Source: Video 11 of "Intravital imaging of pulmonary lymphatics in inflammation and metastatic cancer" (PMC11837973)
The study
The authors built a small 3D-printed window that holds tissue against a coverslip with gentle suction, and use it to film lymphatic vessels, fluid and immune cells in the lungs of living, anaesthetised, ventilated mice.

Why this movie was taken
To try the same window on other organs that are hard to reach or keep still. Prox1-eGFP:Rosa26 mTmG mice, with no inflammatory or tumour treatment described, received Evans blue intravenously before imaging. Green: Prox1-eGFP, reporter for lymphatic endothelial cells. Red: cell membranes (mTmG). Blue: Evans blue, labelling blood plasma proteins. One field is shown at a time, with the organ named top left: the first segment is liver (hilum), the last is heart (ventricular wall, beating); the caption also lists spleen (hilum), presumably between them. Single-plane 2D scans. Scale bar 50 µm. The printed clock does not run continuously across the movie (0:08:16 in the first frame, 0:00:18 in the last); its units are not stated.

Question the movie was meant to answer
Can lymphatics be imaged stably in each organ, and what do their walls, contents and plasma dye look like over time?

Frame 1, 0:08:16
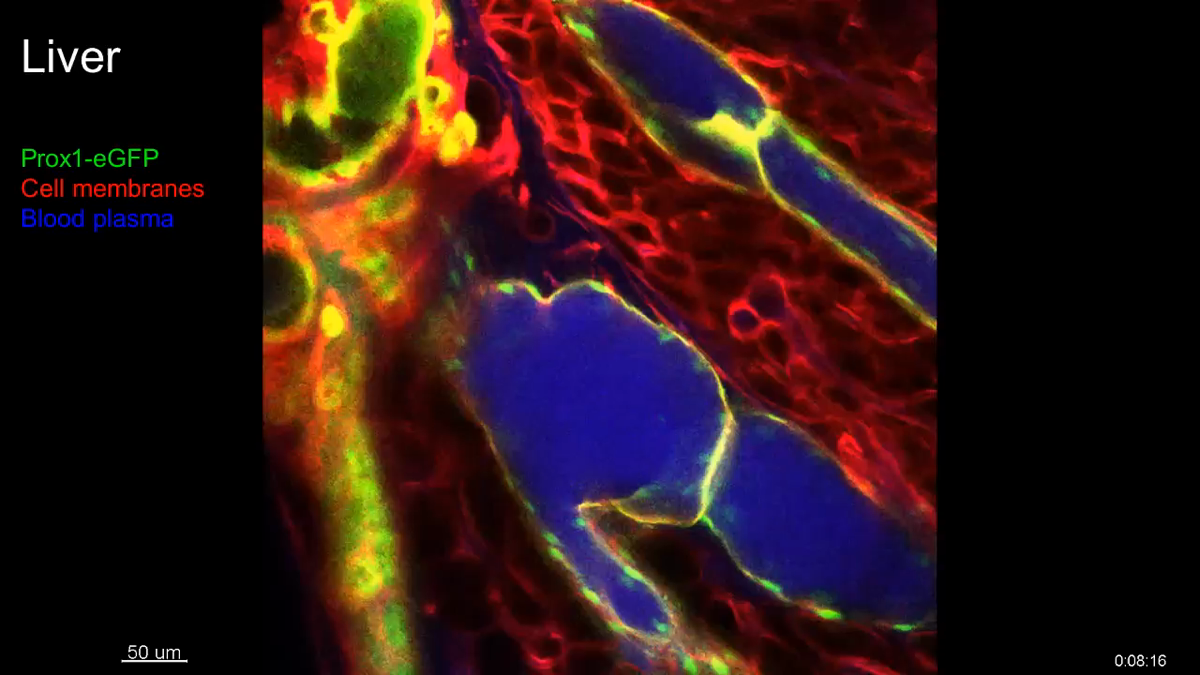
The liver drains through lymphatics that leave at the hilum, and this field catches them as collecting vessels. In the liver generally, albumin passes easily through leaky sinusoids into the interstitium, so hepatic lymph is abundant and protein-rich. Collectors carry it toward lymph nodes, and their paired valve leaflets limit backflow. Evans blue, which binds albumin in blood, should therefore trace plasma protein into lymph, while Prox1-eGFP identifies the lymphatic endothelium. The movie asks whether the window can hold these vessels still enough to follow their walls, valves and contents.

By now the dye has already reached the lymph: it fills the Prox1-lined lumens evenly and far more strongly than the surrounding tissue, consistent with protein leaving the blood and being collected. The vessels are open and distended, the largest well over 100 µm across, with a thin endothelium and a smaller branch joining it. Bright partitions cross both main vessels and are probably valve leaflets; the thick Prox1 signal in the upper one fits the high Prox1 known in valve endothelium. One frame cannot show flow direction or valve movement. The eGFP-positive structures alongside without dye may be biliary epithelium, since Prox1 is not strictly lymphatic in liver, or autofluorescence.

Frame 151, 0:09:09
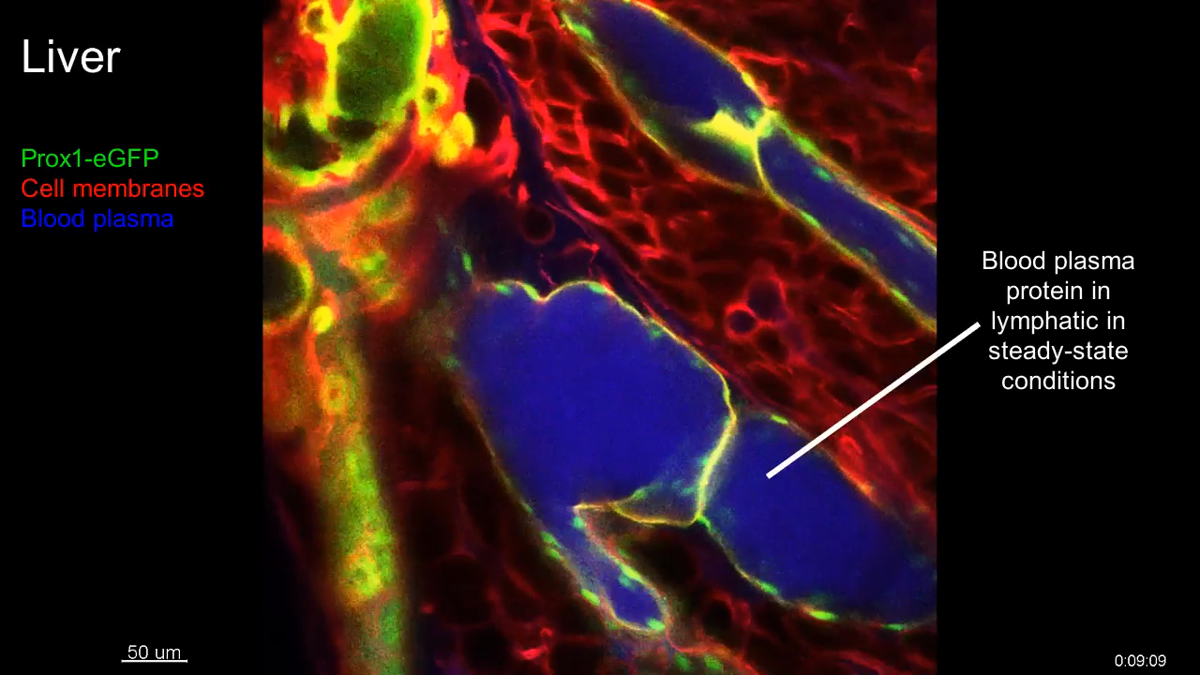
The collecting lymphatics stay distended and protein-filled over this interval: the walls keep their calibre, and dye stays nearly constant on both sides of each partition. The authors' label confirms that the dye marks plasma protein in lymph under steady-state conditions, meaning without inflammation. Protein is therefore present in hepatic lymph at baseline, as expected if leaky sinusoids continuously supply it (hepatic lymph is known to be protein-rich, PMC9424489).

The large vessel's partition is not still: several times it tilts and shifts by about 10 µm and returns. The upper vessel's valve region and the duct-like structure beside the vessels move at the same moments, though only by 1–2 µm, so shared tissue motion or a changing section is the likelier cause than valve opening; some leaflet flexing remains possible. No contraction wave narrows the vessels.

Uniform dye cannot show flow, but rare bright specks in the lumen act as tracers. One drifts about 10 µm away from the partition over six images, while another covers nearly that distance between two images in mid-lumen, heading toward the side branch. Lymph is thus probably not stagnant, and slower beside the partition than in the open lumen, though two specks cannot give a net direction.

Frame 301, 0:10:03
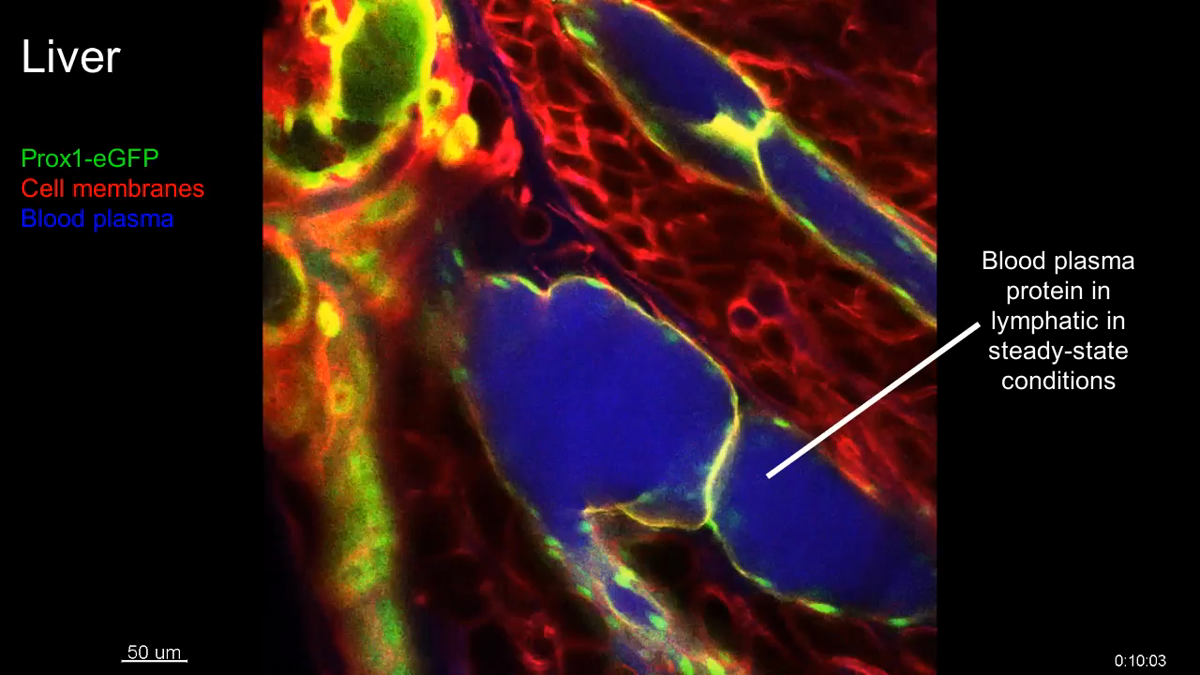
The collecting lymphatics remain in the same filled state: the main vessels keep their calibre and dye changes little on either side of the probable valves. Plasma protein entry and drainage are therefore probably close to balanced, though uniform dye still hides most flow.

The large vessel's partition makes further excursions of roughly 6–11 µm and returns each time, while the upper vessel's valve region moves by only a few µm at the same moments. This repeated, shared movement supports tissue displacement or a shifting section over valve opening.

The small side branch now looks nearly pinched off from the main lumen, with Prox1-positive wall where there was dye. This is probably not a contraction, because the branch had narrowed and reopened earlier in the interval, while the outlines of the surrounding parenchymal cells changed along with it. More likely, slight residual movement, perhaps from ventilation, carries the optical plane from the branch's lumen onto its sloping wall. A brief local contraction cannot be fully excluded. The window holds large vessels well, but calibre changes in small branches need a volume scan.

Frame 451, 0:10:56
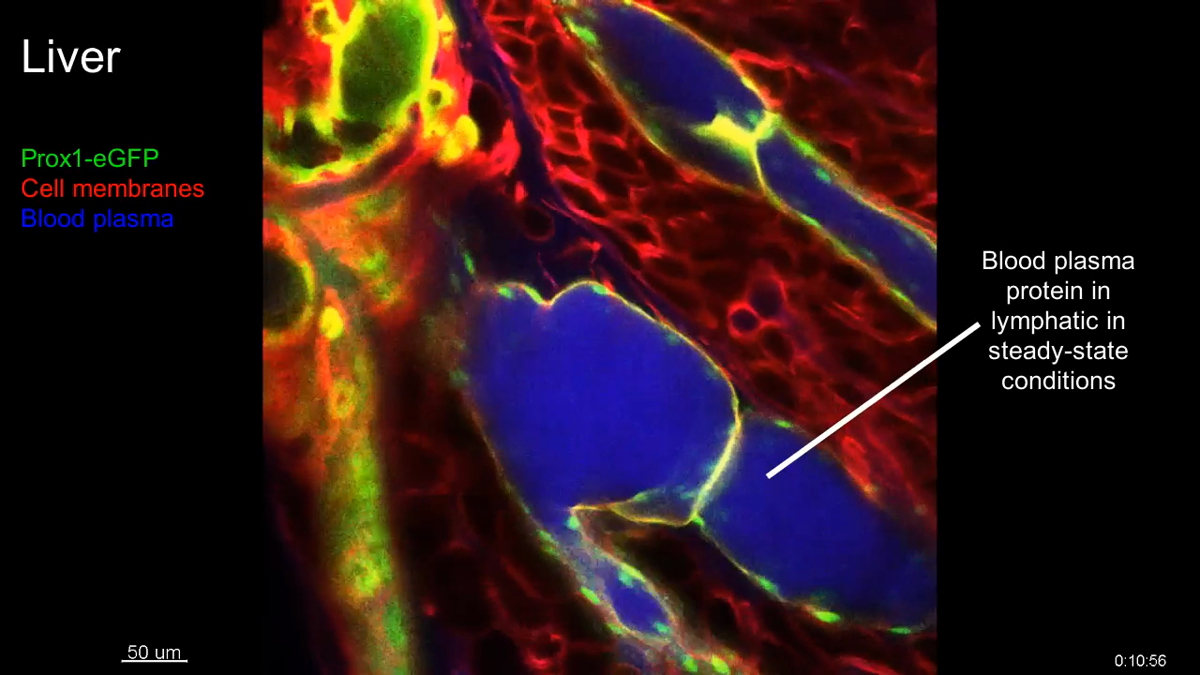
The large collecting lymphatic gains dye late in this interval: from about 0:10:35 its Evans blue signal rises by several percent, with a smaller rise beyond the partition, while the upper collector and the surrounding tissue stay constant. Because only one vessel brightens, a change in display or laser power is unlikely; lymph richer in labelled protein has probably arrived, implying slow movement along this vessel. A slightly different section through its lumen could contribute. The vessels stay distended without a contraction wave.

The side branch regained a dye-filled lumen soon after its apparent pinch, then looked partly separated from the main vessel again. This repeated change, without sustained narrowing, supports a shifting optical section over a local contraction.

The partition in the largest vessel also alters its tilt and apparent thickness, as it has done repeatedly, and its lower attachment ends up roughly 10 µm nearer the branch. A leaflet swinging in flow should pivot about a fixed base, but here the base and adjoining wall move too, and nearby parenchymal cell outlines change. Slight tissue motion is therefore the likelier cause, although small leaflet flexing could be hidden within it. The upper vessel's partition barely changes, so the two probable valves show no coordinated opening.

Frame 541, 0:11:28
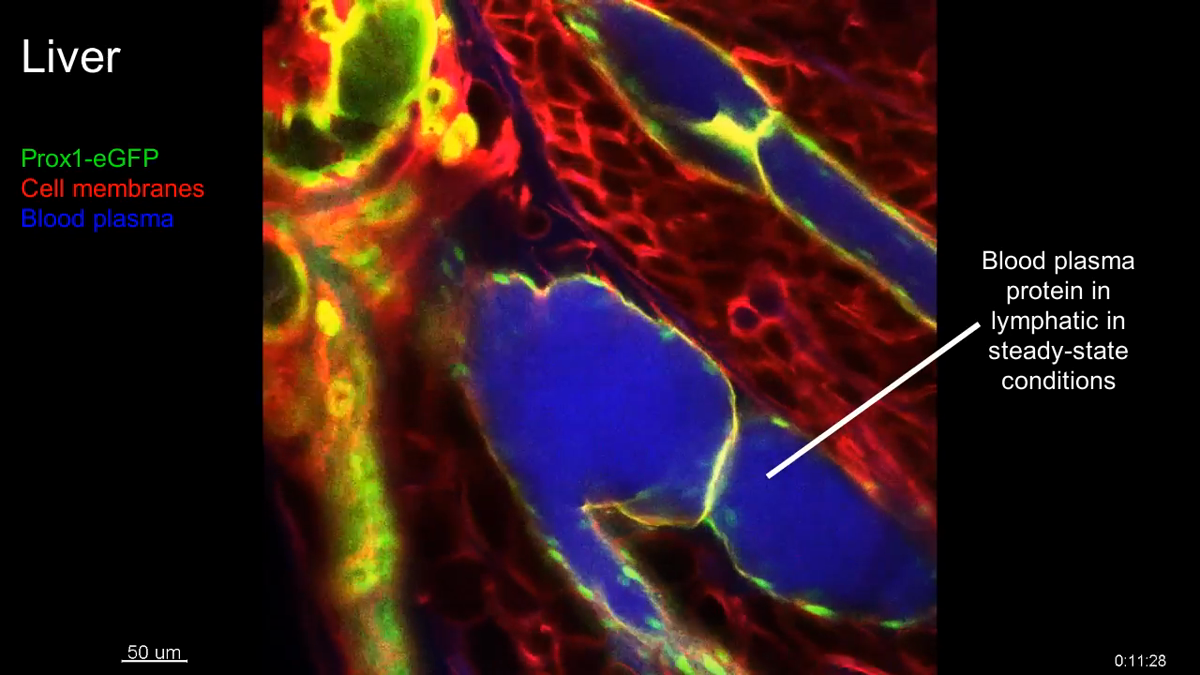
The large collecting lymphatic keeps gaining labelled protein: by the end of the interval its Evans blue signal is roughly a fifth above its starting level. The segment beyond the partition catches up, mainly in the last ten clock counts, while the upper collector does not change. The main lumen brightens first and the next segment later, so lymph may be moving across the partition in that direction, although the side branch brightens too and a single plane cannot prove the route.

The side branch and this vessel share one lymph-filled space: dye runs without a break from the large lumen into the branch, and no leaflet closes its mouth in this plane.

The connection appears, partly closes and then widens, rather than opening in one smooth relaxation. Meanwhile the wall's notch, the base of the probable valve and the outlines of neighbouring structures shift together, and the valve base moves roughly 10 µm back away from the branch. Such reversible, shared movement again favours tissue carrying a different section through the focal plane over muscle contraction or a pivoting leaflet.

The main vessels keep their calibre and the upper probable valve stays unchanged, so no pumping stroke is visible. The rising protein load shows that drainage here is not perfectly steady.

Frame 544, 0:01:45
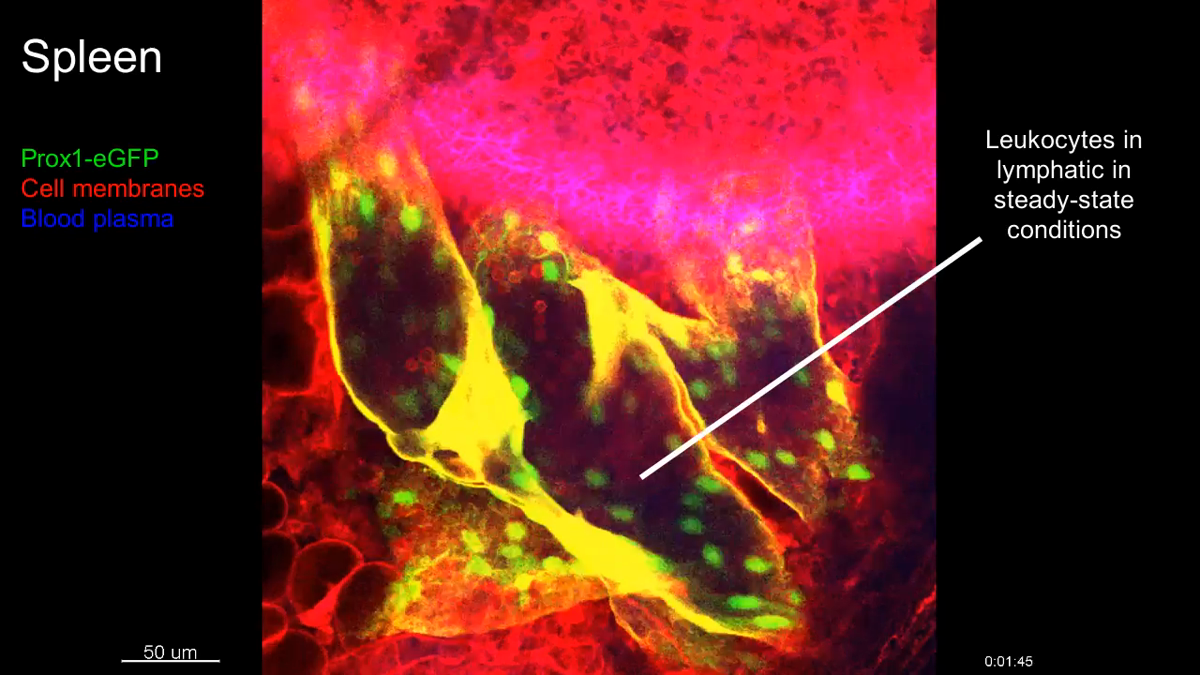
The spleen's hilar lymphatics hold immune cells at baseline: small membrane-outlined cells, about 6–7 µm across, sit inside the Prox1-lined lumens, and the authors label them leukocytes. Their size fits lymphocytes. The spleen is known for deep efferent lymphatics (PMC10113473), so these cells have probably left its white pulp, but whether these particular segments carry them outward is not yet visible.

Within one clock step the cells in the central and neighbouring lumens change position while the walls stay put, which points to cells carried in moving lymph. So short a stretch leaves direction and speed open.

The many oval eGFP-positive bodies are probably endothelial nuclei in the vessel walls, not leukocytes, and the thick Prox1-rich folds are probably valves or junctions. What look like fat cells lie alongside. Evans blue is faint in the lumens but strong along the splenic border, suggesting less plasma protein in this lymph than in liver, though display settings and time after injection may differ.

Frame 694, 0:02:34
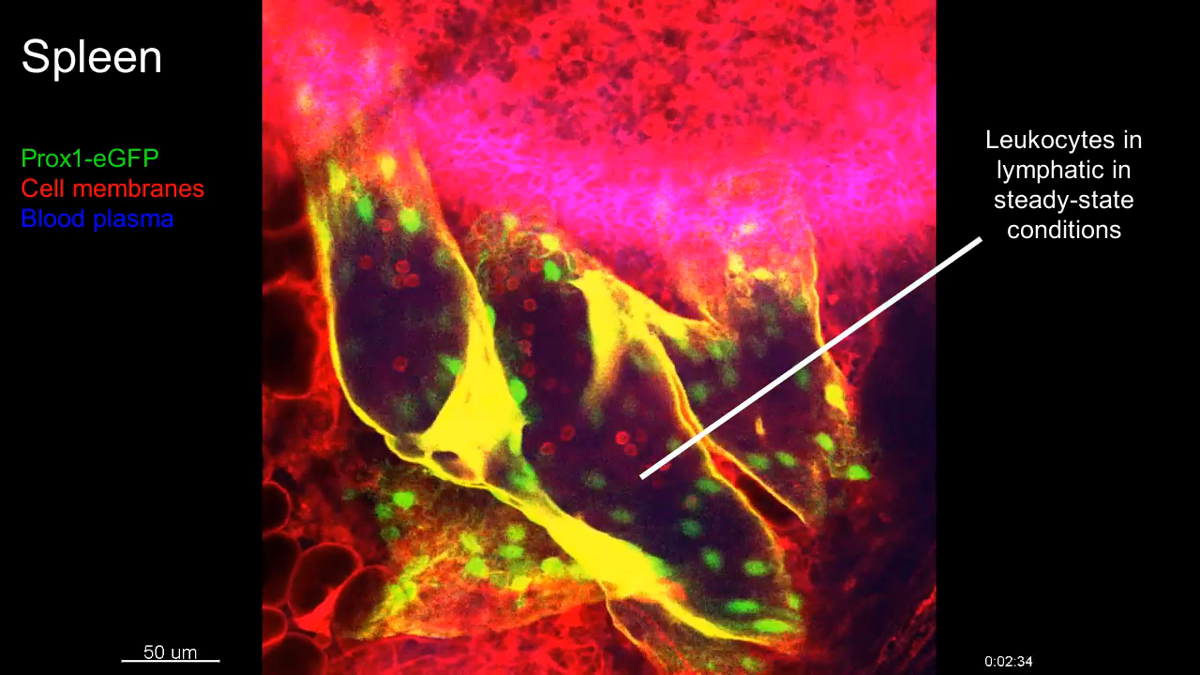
The spleen's lymphatics are moving leukocytes in a consistent direction, and within this plane it is toward the spleen. In the vessel nearest the fat cells, small groups appear beside the Prox1-rich fold, travel up the lumen and leave the plane at the splenic end, typically at about 7 µm per clock count and sometimes faster. In the central vessel, cells enter from the far end and pass toward the fold side: one loose group covers about 25 µm per count near 0:02:10, and another about 10 µm per count at the end of the interval. Walls and endothelial nuclei stay put, so these are cells carried in lymph.

This does not fit a simple picture of straight outflow from the organ. These segments may loop along the hilum before leaving it, or flow may be reversed here; a single plane cannot tell which.

A short column of leukocytes between the fold and the opposite wall behaves differently, drifting only a few µm while cells farther along the lumen stream past. That suggests a sheltered, slow pocket beside the fold, as in a valve sinus, or weak adhesion to endothelium out of plane.

No wall contracts, so whatever drives this lymph lies outside the segment in view.

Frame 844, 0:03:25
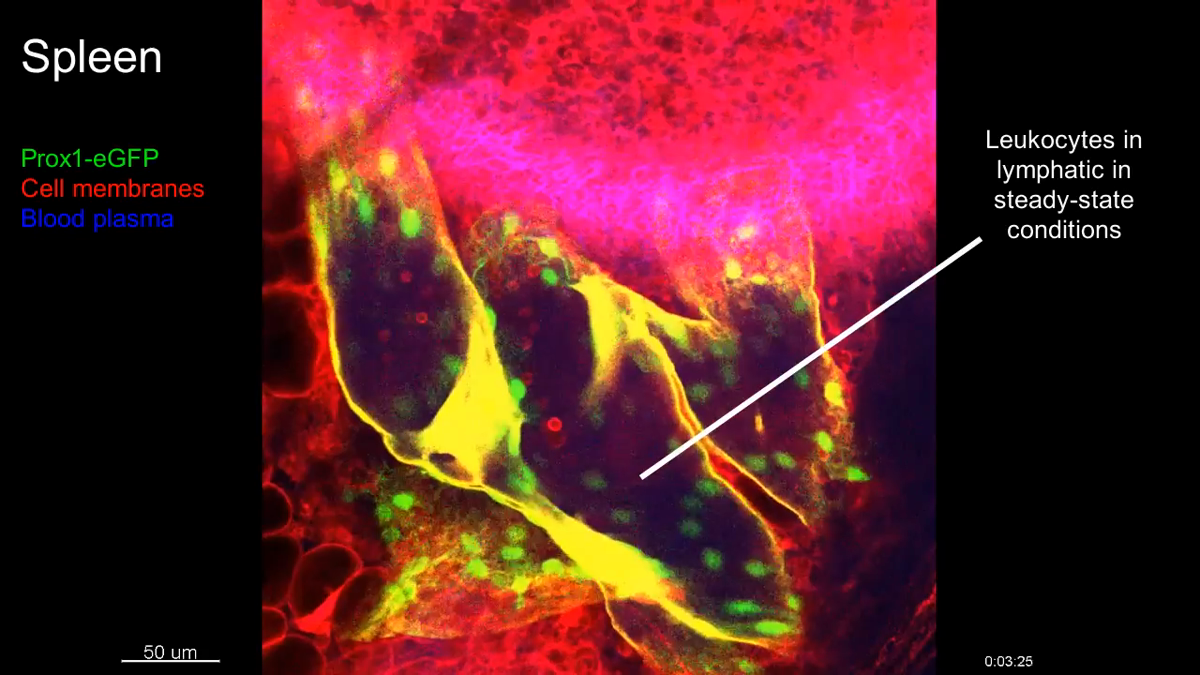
The spleen's lymphatics keep carrying leukocytes toward the splenic end, but the flow slows markedly. In the vessel nearest the fat cells, successive small groups enter beside the fold and climb the lumen along smooth, decelerating paths. Typical speed falls from about 7 µm per clock count earlier to 3–4, and the last cells to enter nearly stop. The central vessel's open lumen also empties of moving cells; one bright cell about 7 µm across crosses it toward the fold at only about 2 µm per count. Fewer cells and slower cells in both vessels point to a shared fall in lymph flow, rather than chance passage through the plane.

The column between the fold and the opposite wall behaves differently: several cells keep nearly the same spacing and position throughout, and the lowest ones creep a few µm away from the spleen, opposite to the passing cells. This strengthens the case for a sheltered pocket, perhaps with slow recirculation, although weak adhesion to out-of-plane endothelium remains possible.

No cell reverses course in the vessel nearest the fat cells, so back-and-forth pumping is not visible. Walls and endothelial nuclei hold still, and the source of the drive and the cause of the slowing lie outside the field.

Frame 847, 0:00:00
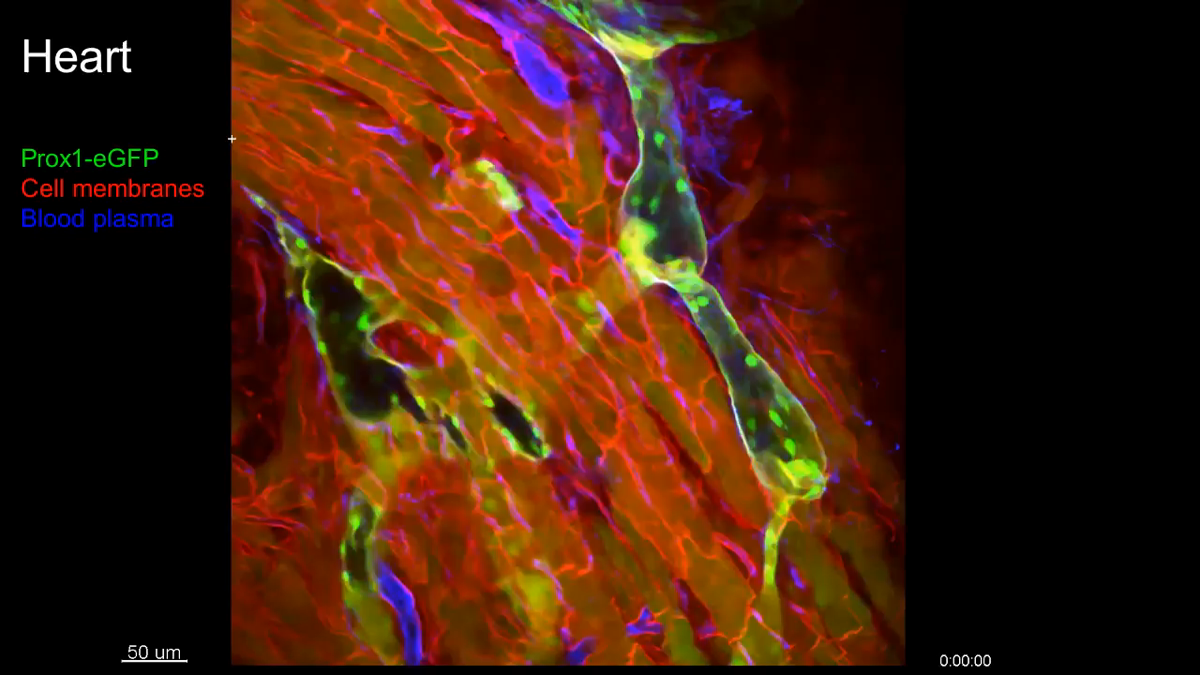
The movie moves to the heart, so differences from the spleen reflect another organ, not a response over time. Here the ventricular wall houses its drainage among working muscle: elongated, membrane-outlined cardiomyocytes run roughly in parallel, with Evans blue-filled capillaries in the narrow gaps between them. Other work shows that the beat helps propel cardiac lymph by squeezing these vessels.

One Prox1-lined lymphatic swells to about 60 µm and narrows at Prox1-rich folds, resembling collector segments separated by valves. A more irregular vessel wraps around an island of tissue and is probably a pre-collector or initial lymphatic. Both are open, with eGFP-bright endothelial nuclei along their walls. Dye is weak in the beaded lumen and nearly absent from the irregular one, suggesting less plasma protein in lymph than in liver, though timing and display may differ.

Weak eGFP-channel signal in cardiomyocytes may be their own Prox1 expression or autofluorescence. Their sharp membranes suggest good stabilisation, but one frame cannot show the beat, valve movement or flow.

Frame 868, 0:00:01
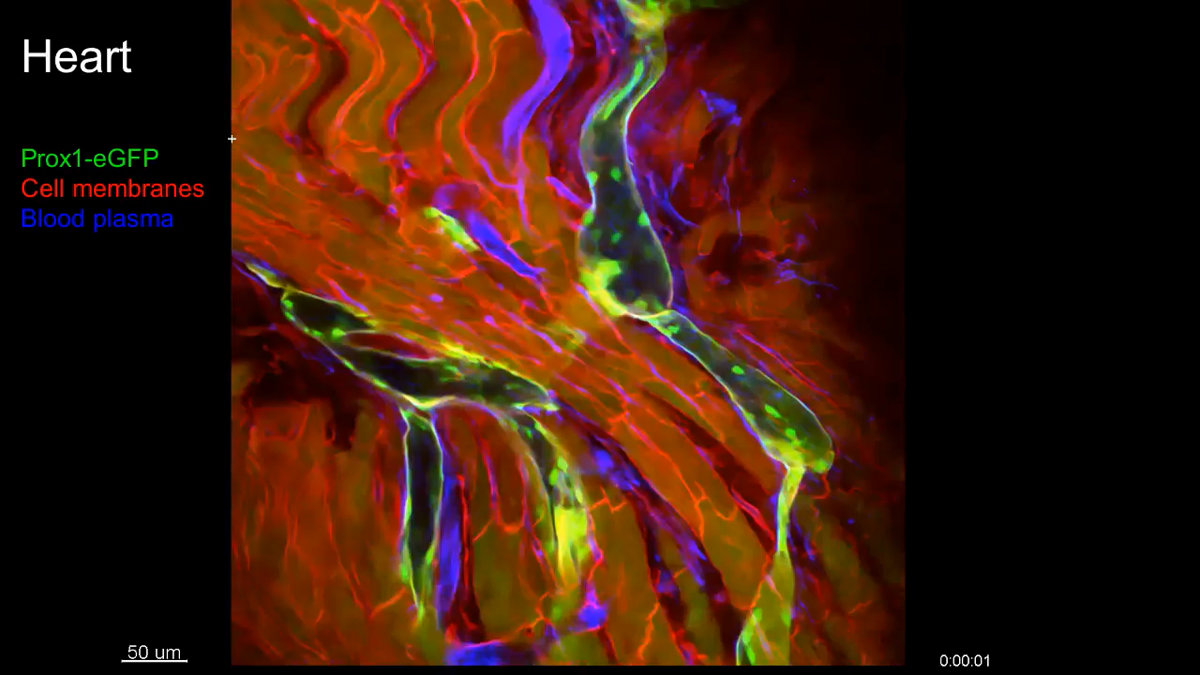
The ventricular wall is beating, and its contraction carries cardiomyocytes, capillaries and lymphatics together. The tissue shifts and bends by tens of µm, then nearly regains its starting arrangement before moving again. The S-shaped bends in muscle and vessels are best read as motion during the line-by-line scan, not as buckled cells. My earlier inference of good stabilisation probably came from a quiet phase: the window lets the wall beat but returns it close to the same place.

The irregular lymphatic alternates between a broad lumen and a flattened, elongated one, its tissue island flattening with it. Squeezing by muscle could do this, but scan distortion and a shifting optical section could too. At some phases, vessels below it come into view and appear to join it, supporting a branched pre-collector or initial network.

The beaded vessel keeps its narrowed, Prox1-rich junction and weak dye throughout. No valve opening or lymph displacement can be resolved.

